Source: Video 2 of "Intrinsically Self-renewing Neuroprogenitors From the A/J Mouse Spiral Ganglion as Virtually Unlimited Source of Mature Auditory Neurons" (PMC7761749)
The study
The authors isolate progenitor cells from the spiral ganglion of neonatal A/J mice, grow them as floating neurospheres (called phoenix cells), differentiate them on Matrigel by withdrawing growth factors, and characterise the resulting cultures, which may contain neuronal and glial cells.

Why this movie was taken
It is one of a set testing 100 µM glutamate, ATP or kainate on phoenix cells, human fetal sphere-derived cells and mouse explants. Here phoenix cells differentiated for 7 days were loaded with the calcium dye FLUO-8 and given 100 µM glutamate. A grey transmitted-light view shows the cells; the overlaid colour appears to be FLUO-8 signal, from blue/purple (low) to yellow/white (high), though no colour key is given. Single panel. The methods state one picture per second for 3 min, but the file holds about 360 distinct frames, so its timing is unsure. The moment of addition is not stated. No scale bar seen.

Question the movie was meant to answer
Does the calcium signal in these cells change during glutamate stimulation, and if so, in which cells and when?

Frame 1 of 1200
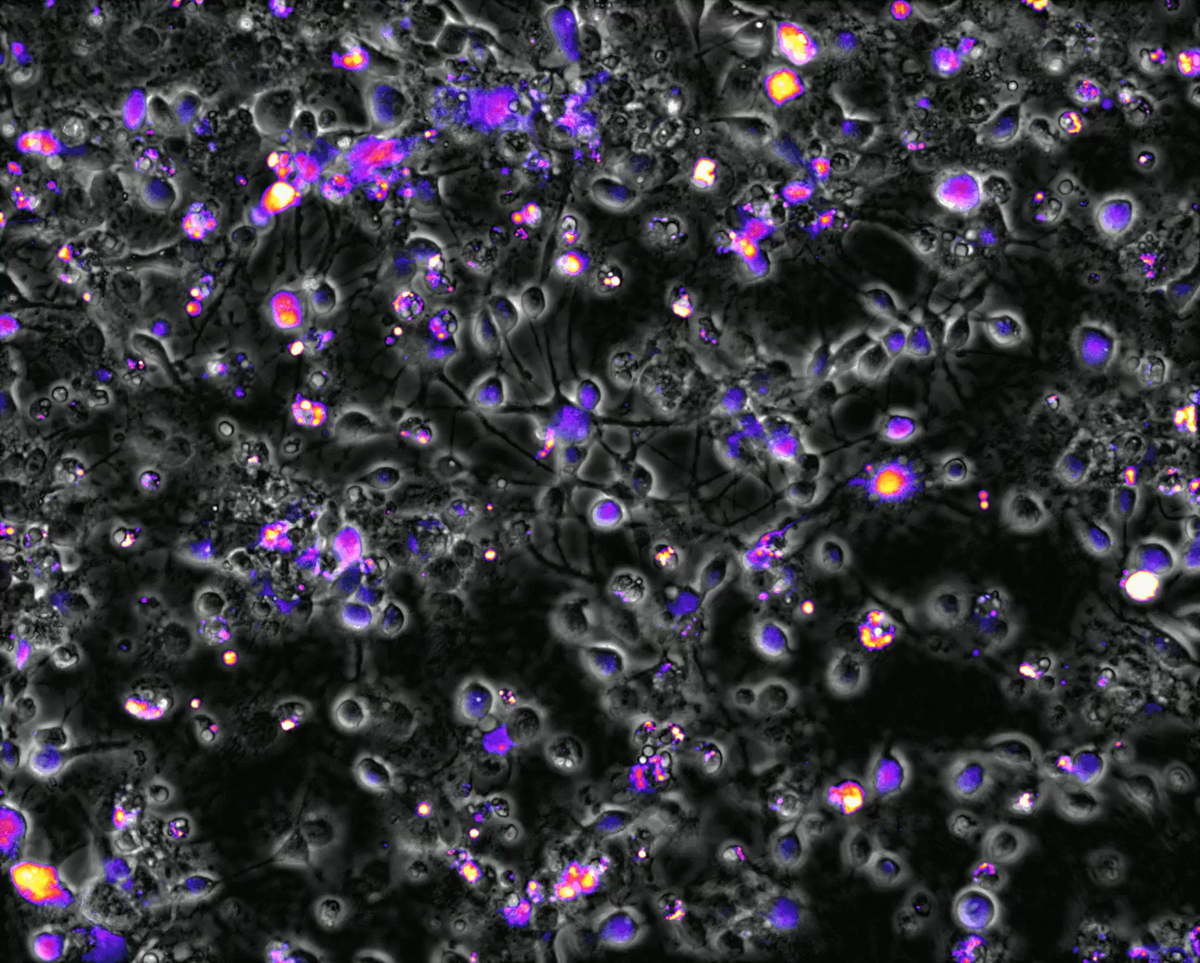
This culture grew from spiral ganglion progenitors that had a week without growth factors to become neurons and glia. In the cochlea, inner hair cells release glutamate onto spiral ganglion neurons. AMPA-type receptors there depolarise the neuron, and calcium enters, largely through voltage-gated channels; metabotropic receptors, in neurons or glia, can instead release calcium from the endoplasmic reticulum. Adding 100 µM glutamate tests whether these derived cells have built any such pathway. FLUO-8 brightens when it binds calcium, but it also reads brighter where a cell is thick or heavily loaded, so each cell must be compared with itself over time.

At this moment most intact cells hold low signal. Small oval somata, some clustered, send out thin, branching processes that form a loose network, a shape that suggests neurons, while flatter cells between them may be glial; shape alone cannot settle identity. Many somata are dim or unlabelled, fitting low resting calcium or poor loading. A few cells are already intense, including one with a bright centre and spiky edge, and could be active, overloaded with dye or injured. Much of the brightest signal sits in fragmented, granular bodies, probably dying cells and debris. Since the time of addition is unknown, this is only a provisional baseline.

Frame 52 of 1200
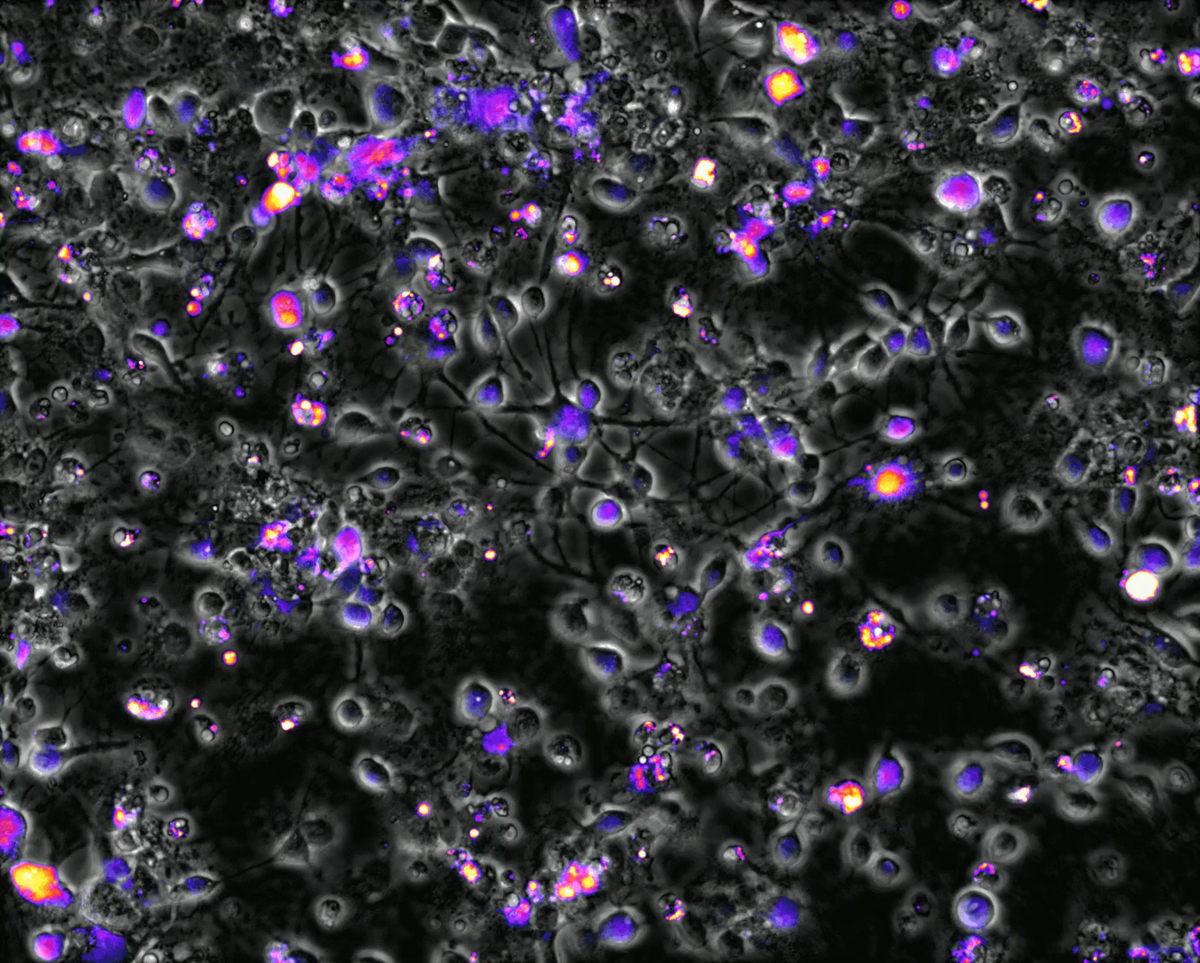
The cells hold their calcium steady over this interval: neither the small process-bearing somata nor the flatter cells between them brighten or dim beyond flicker, and no wave passes from one cell to the next. Either glutamate has not yet reached them, or it has and these cells are not responding. In neurons with working AMPA receptors, calcium usually rises within seconds of exposure, so the first reading is more likely, but the unknown addition time leaves both open.

The steadiness does inform the earlier question about the intense cells. The spiky-edged cell keeps the same bright centre and dimmer rim throughout, which argues against a brief spontaneous transient and fits heavy dye loading or a lasting calcium overload, as in an injured cell. The granular bodies also stay bright; one small fragment merely changes shape or turns, probably as loose debris, not as a calcium response. The baseline is therefore stable enough that a later rise in individual somata should stand out.

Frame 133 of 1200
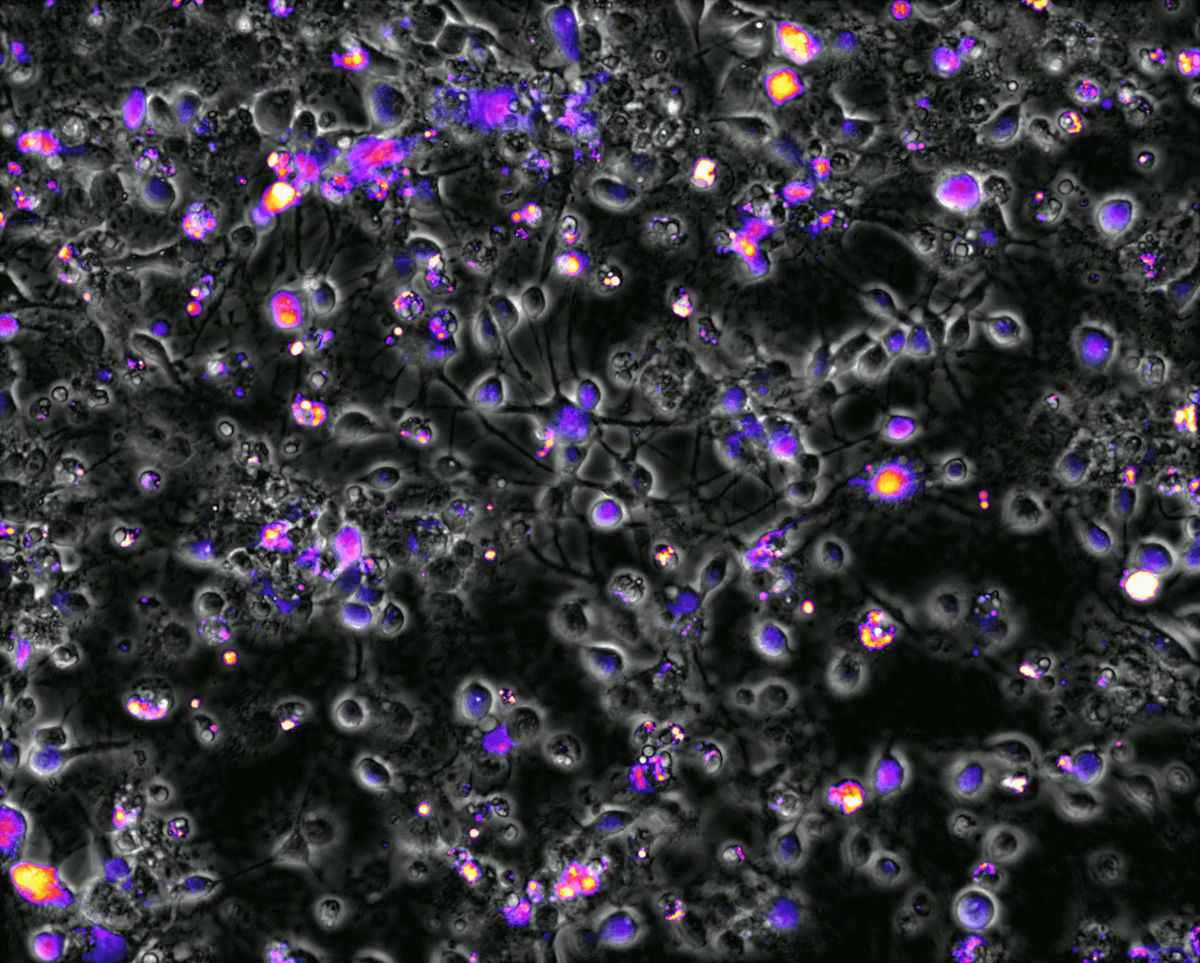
The cells are still at rest: no soma in the network or flatter cell between them raises or lowers its FLUO-8 signal beyond flicker, so there is still no sign of a calcium response to glutamate. The file holds each picture for 50 frames, so this interval adds only one new look at the cells. That is one second at the stated recording rate, or seven to eight if the 24 pictures span three minutes. A lasting rise would show in it, but a brief transient between pictures would not.

The quiet argues against sustained spontaneous activity, though not against short bursts. In the immature cochlea, inner hair cells drive bursts of firing in spiral ganglion neurons; these cultures probably lack that input. Small signals in the thin processes could also escape detection.

The one clear change is the bright fragment among the lower-right somata, which drifts about a third of a soma's width toward the nearest cell while the neighbours stay steady, supporting the earlier reading of loose debris.

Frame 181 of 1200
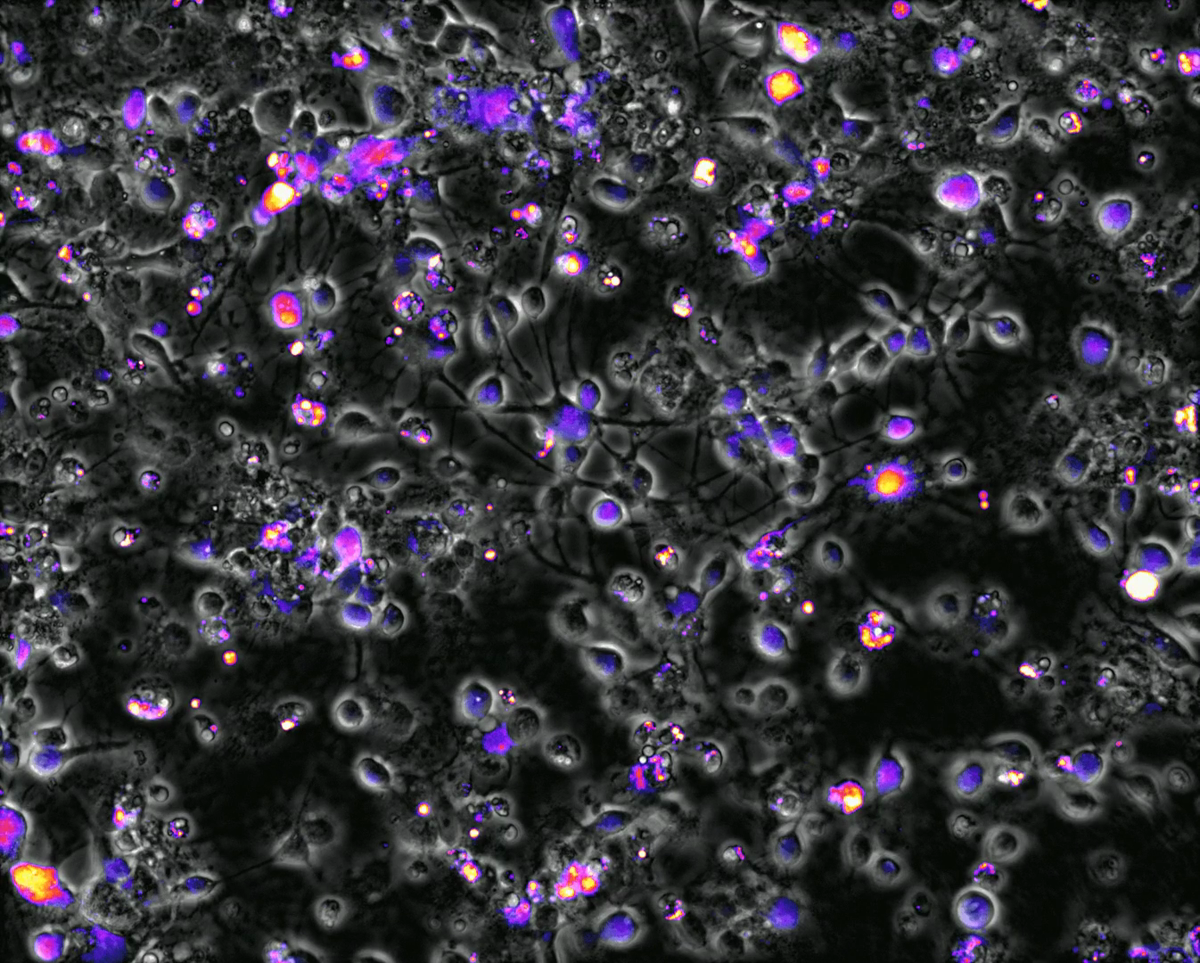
The cells remain at rest: no process-bearing soma or flatter cell between them gains or loses FLUO-8 signal beyond flicker, and no shared event spreads through the network. In intact cells, a level this steady probably reflects a balance, with membrane and endoplasmic reticulum pumps removing calcium as fast as it leaks in, though the dye's brightness alone cannot give the actual concentration.

The somata also keep their outlines and the processes stay attached, so there is no sign of the swelling that prolonged glutamate can cause in neurons with working receptors. With neither a calcium rise nor swelling, the movie still cannot separate glutamate not yet added from glutamate present but ineffective. The spiky-edged cell holds its bright centre, further weakening a transient as its explanation. Only the loose fragment among the lower-right somata moves, edging closer to its neighbouring soma, which stays dim.

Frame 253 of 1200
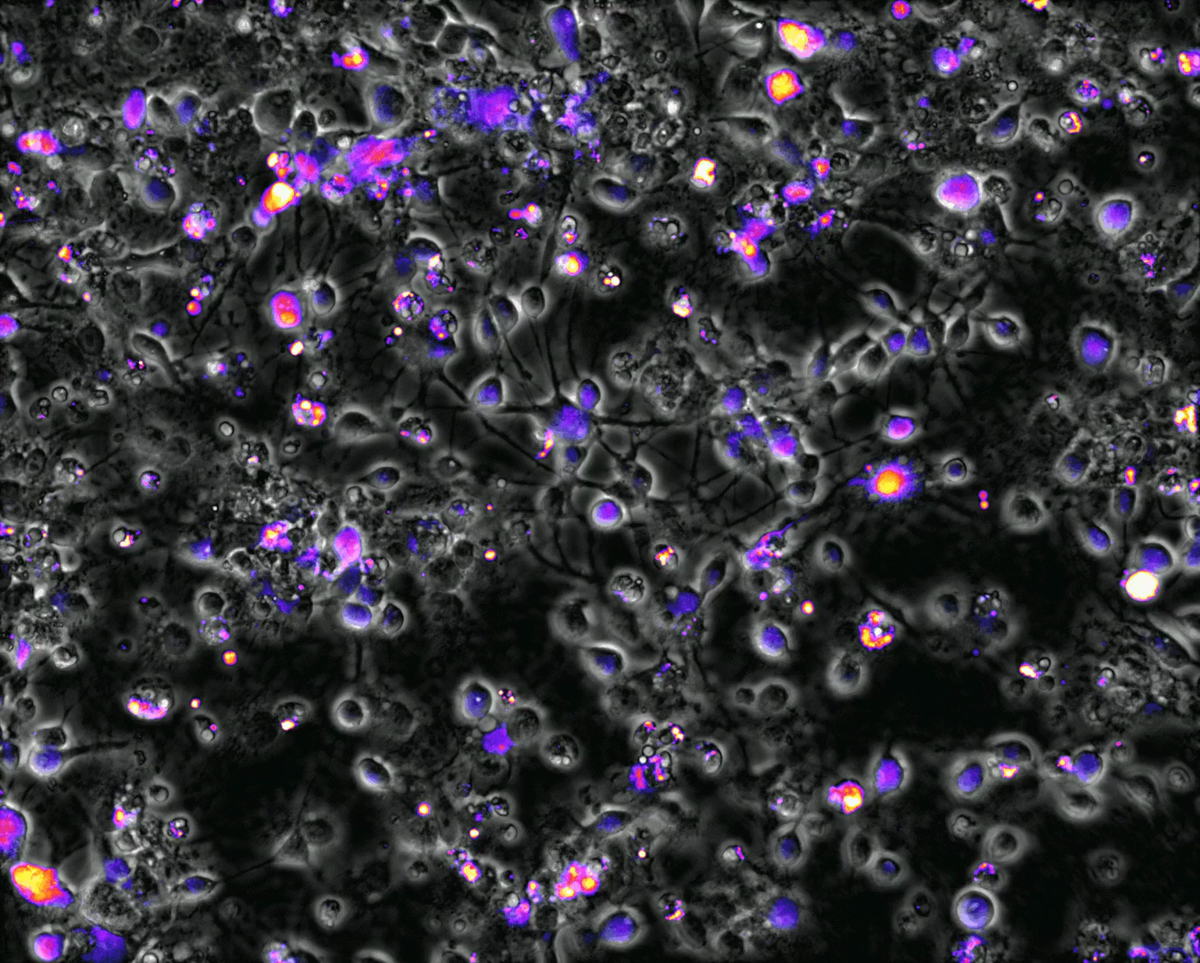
The cells still hold calcium steady: comparing each process-bearing soma and flatter cell with itself, none shows a FLUO-8 rise, and no wave crosses the network. The somata also show no slow upward creep since the first frame; if anything the loaded cells have faded by about four percent. That gives no sign of a gradual calcium build-up, such as slow store release or failing pumps would cause, though it still cannot show whether glutamate is present.

The very bright round body near the edge of the network touches a soma that stays dim, so if it is an overloaded cell, its calcium is not visibly spreading to that neighbour. Its own signal is saturated, however, so further rises within it would be hidden. The loose fragment among the lower-right somata now reaches the edge of its neighbouring soma without any matching change in that cell, so simple contact with debris does not raise calcium there.

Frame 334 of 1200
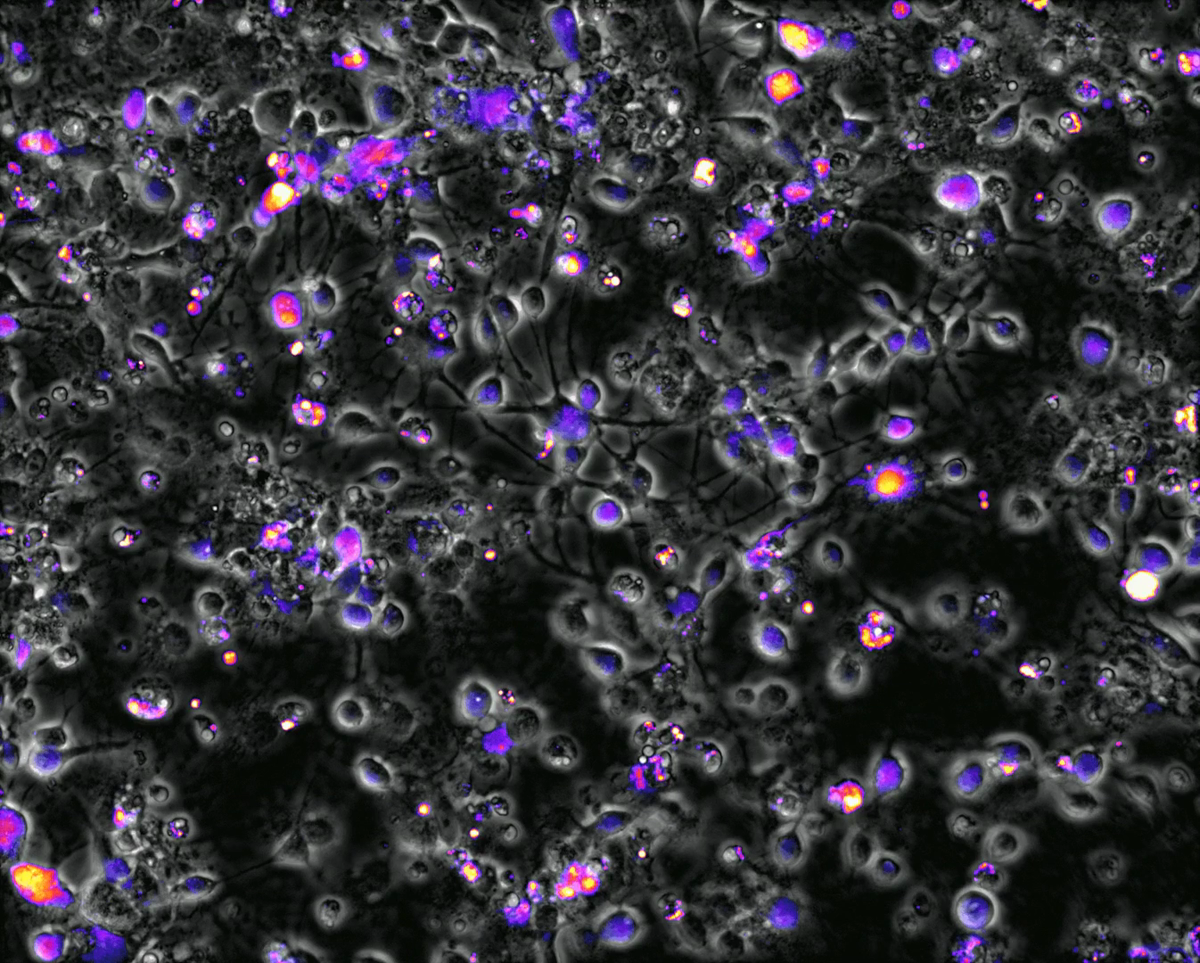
The cells remain at rest: in the one new picture of this interval, no process-bearing soma or flatter cell between them raises its FLUO-8 signal, and the spiky-edged cell keeps its bright centre. The loaded cells instead continue a slight fade, about seven percent since the first frame, which fits dye bleaching or leakage or a small loss of resting calcium. A fade this small could hide an equally small calcium rise, but not a typical glutamate response. Whether glutamate has reached the cells is still undecided.

The fragment among the lower-right somata now overlaps its neighbouring soma, having travelled about one soma length since the start. Its path keeps the same direction from picture to picture, so it is not tethered or jiggling inside a compartment; slow drift in the fluid fits better. Capture by a glial-like cell is possible, but no engulfment is visible, and the soma beneath shows no calcium change of its own.

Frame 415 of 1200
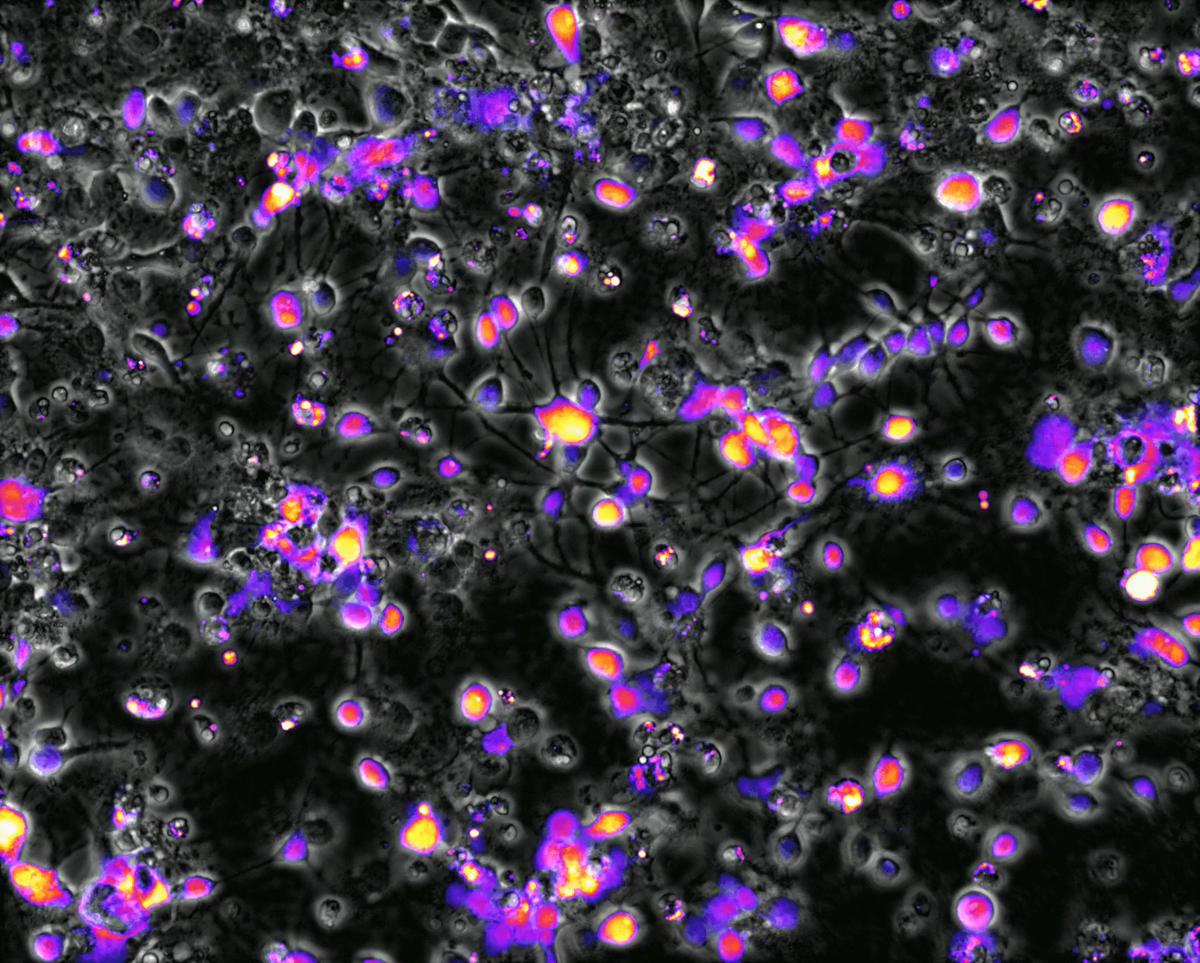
The culture now raises its calcium, most simply because glutamate has reached it, making the earlier quiet stretch the pre-response baseline. The first responders, about an eighth of the cells that will be counted as active, are somata toward the right and lower edges, seen from frame 351. In the next picture, at 401, the active share reaches about half as many central cells switch up, including the process-bearing soma at the network's hub. This order fits glutamate spreading from the lower right, though each step spans an unsampled gap.

In isolated spiral ganglion neurons, 100 µM glutamate raises calcium through non-NMDA receptors and voltage-gated channels, and metabotropic mGluR1 also works (PMC13162952). Here AMPA and kainate receptors are not the obvious route, because the companion recording of phoenix cells with kainate shows no such rise. Metabotropic store release or NMDA receptors therefore deserve equal weight, in neurons and in the broad, possibly glial cells. That companion also makes fluid disturbance less likely, unless its drug never arrived.

The soma touching the saturated round body now brightens, showing it can respond, while the spiky-edged cell barely changes. No recovery is visible yet.

